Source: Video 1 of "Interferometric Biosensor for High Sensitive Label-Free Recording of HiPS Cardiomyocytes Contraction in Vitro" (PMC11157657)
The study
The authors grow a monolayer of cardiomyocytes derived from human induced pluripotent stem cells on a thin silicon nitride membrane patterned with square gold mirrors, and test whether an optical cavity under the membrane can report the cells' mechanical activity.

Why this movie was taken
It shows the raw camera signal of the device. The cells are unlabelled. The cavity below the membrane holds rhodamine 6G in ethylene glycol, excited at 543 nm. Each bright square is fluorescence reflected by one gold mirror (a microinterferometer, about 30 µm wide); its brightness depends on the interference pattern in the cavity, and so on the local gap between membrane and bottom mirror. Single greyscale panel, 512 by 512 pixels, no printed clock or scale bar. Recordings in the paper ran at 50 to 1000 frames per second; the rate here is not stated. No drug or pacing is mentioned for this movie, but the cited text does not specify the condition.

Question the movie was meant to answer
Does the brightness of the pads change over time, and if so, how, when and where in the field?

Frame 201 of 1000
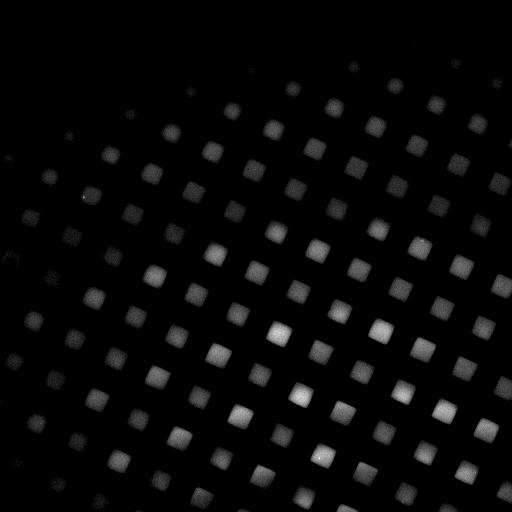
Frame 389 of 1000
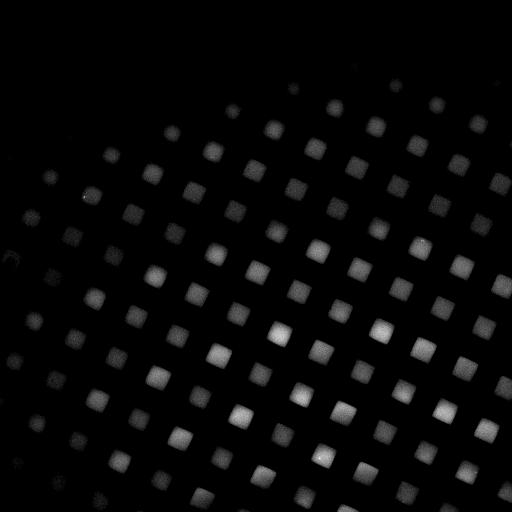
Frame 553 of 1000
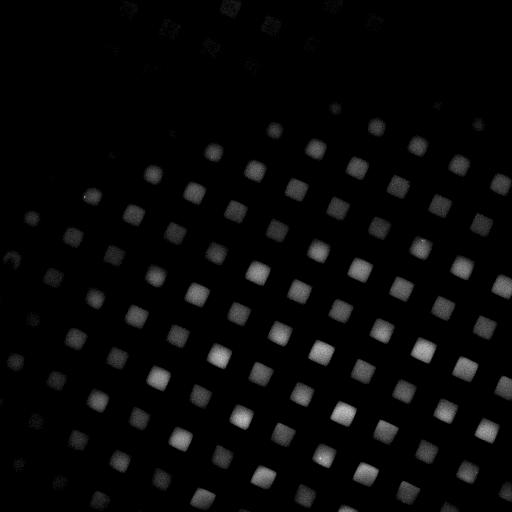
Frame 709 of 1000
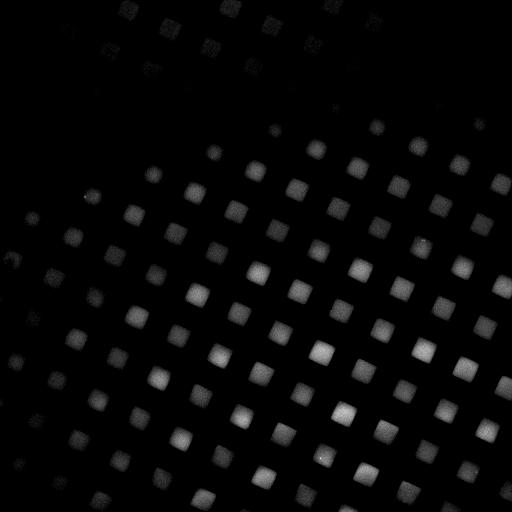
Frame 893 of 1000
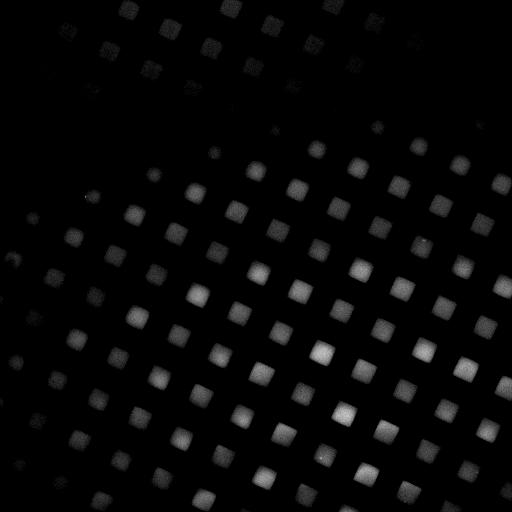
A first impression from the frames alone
The beat speeds up by about 1% between the two halves of the movie, around the time the resting gap drifts fastest. The notes call the interval unchanged, but their own peak times suggest otherwise. Peaks from 41 to 521 span 13 intervals in 480 frames (36.9 each). Peaks from 521 to 996 span 13 intervals in 475 frames (36.5 each). The 5-frame cumulative difference is larger than rounding of single peaks, and the shorter intervals cluster after about frame 558, just after the fast drift at 465-545. A fixed-rate stimulator would not normally change its interval, so this weakly favours spontaneous pacemaking. Inference: one slow cause, such as warming by the excitation light, could both raise the pacemaker rate and move the gap. Spontaneous rate depends on temperature. Membrane stretch acting on the pacemaker cells is a more speculative link.

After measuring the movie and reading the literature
Heart-cell sheet speeds up about one percent
In this one recording the beating heart-cell sheet really does quicken by about 1%, gradually and mostly towards the end, with no measurable tie to the drift of the sensor; the change is small compared with the rate variation already reported for such cells, but its cause is untested.

First, what did not hold. The reader tied the quickening to the period of fastest sensor drift. Drift per beat and beat interval are unrelated (rho 0.02; detrended -0.22, p=0.30; n=25). The change is gradual and late: without the last seven intervals it is no longer significant. Its cause cannot be tested here, because there are no camera timestamps, temperature record or repeat recording.

What did hold is the quickening itself. A sheet of stem-cell-derived heart cells beats 26 complete times. Matching each beat to a common template (error about 0.03 frame) gives 36.92 frames for the first 13 intervals and 36.59 for the last 12, 0.9% shorter. Nine of the last 12 intervals lie below the overall mean, against 2 of the first 13. All six timing markers agree, as do four of four half-fields, brightening and dimming pads, and 200 of 200 random half-sets of pads. A simulated constant rhythm seen through drifting fringes shows no trend, and a simulated acceleration is recovered, so fringe movement is not the cause.

The most likely cause is slow spontaneous wander of the rate (about 60%, inferred). Total variation is 0.64%, against 3% in unpaced hiPSC clusters (PMC6773847), and a brightfield movie without fringe readout shortens by 1.4% over 8 beats, while the calcium movie hardly changes. Against this, the beats are so regular that published correlation exponents for hiPSC clusters (0.83-1.14; PMC6403385) reproduce such a slope in only about 0.5-18% of simulated records. A directed cause therefore remains open.

Warming is the main such rival (25%). A few tenths of a degree would suffice (my arithmetic), but nothing here measures temperature and drift does not track rate. Uneven camera timing (10%) predicts a 1.6% shorter waveform; measured -0.4 +/- 1.0%. Dropped frames would leave three times the observed irregularity. A changing interval argues against a well-timed fixed-rate stimulator, and the paper cites this video while describing spontaneous beating.

The paper does not plot intervals in any figure opened and calls the resting signal steady. The quickening is real, small and of a known kind. Minutes-long recordings at several light levels, with timestamps and a temperature probe, would separate wander from warming.

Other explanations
1. Slow warming of cells and cavity: about 25%. Untested, no temperature record. For: the trend is directed, and PMC10098744 fits rate = a(T-T0), T0 about 20.7 C, so by my arithmetic the roughly 1.6% fall along the fitted line needs about 0.27 C at 37 C. Against: drift speed does not follow interval; the rate change is late, whereas warming after light-on would be expected to be early (inference); Video 3 also quickens in brightfield (lamp heating not excluded).

2. Uneven camera timing: about 10%. Untested directly, no timestamps. A slowing camera should shorten the waveform by 1.6%; measured -0.4 +/- 1.0%, about 2 SE away, and real faster beats may shorten too.

3. Dropped frames: about 2%. Eight random drops left 0.62 frame residual from a smooth curve; observed 0.20.

4. Fringe-phase bias: about 1%. Excluded by opposite-sign pads and the constant-rate simulation.

5. Membrane stretch on pacemaker cells: about 1%. Stretch and release transiently raise rate in murine monolayers at 5% strain (PMC9541716), but contraction moves this membrane about 40 nm and drift does not predict interval.

6. Fixed-rate pacing with good timing: about 1%. Interval changes; the only pacing described is 3 Hz.

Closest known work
Nearest: PMC6403385 (opened, Table 2 read): hiPSC-CM aggregates, intervals long-range correlated. Same phenomenon class; differs in electrode readout and up to about 1,600 intervals against 25 here.
PMC6773847 (opened, passages): 19 unpaced hiPSC clusters, CV 0.030, SDNN 26 ms, 1.26 Hz. Variation several times larger than here.
PMC9541716 (opened, passages): murine monolayers, exponent about 0.65, spontaneous rate excursions, transient quickening on stretch and release.
PMC10098744 (opened, passages): hiPSC-CM rate rises linearly with temperature, 0.026-0.16 Hz per degree, imposed 4-degree steps.
Left as new: only that one interferometric recording contains a 0.9% quickening; no new mechanism.

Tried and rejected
Interval against drift speed, raw and detrended: no relation. Step at the fast drift: a smooth curve fits better. Illumination flicker as an internal clock: only beat harmonics among the strongest spectral peaks. My first surrogate test used steep spectra only; with published exponents the chance of the slope fell to about 0.5-18%, so I lowered the wander explanation from 75% to 60%. Left-right offset in half-rise time, about 0.8 frame, not pursued because fringe curvature could produce it. Searches for light effects and stretch found no match to this device.

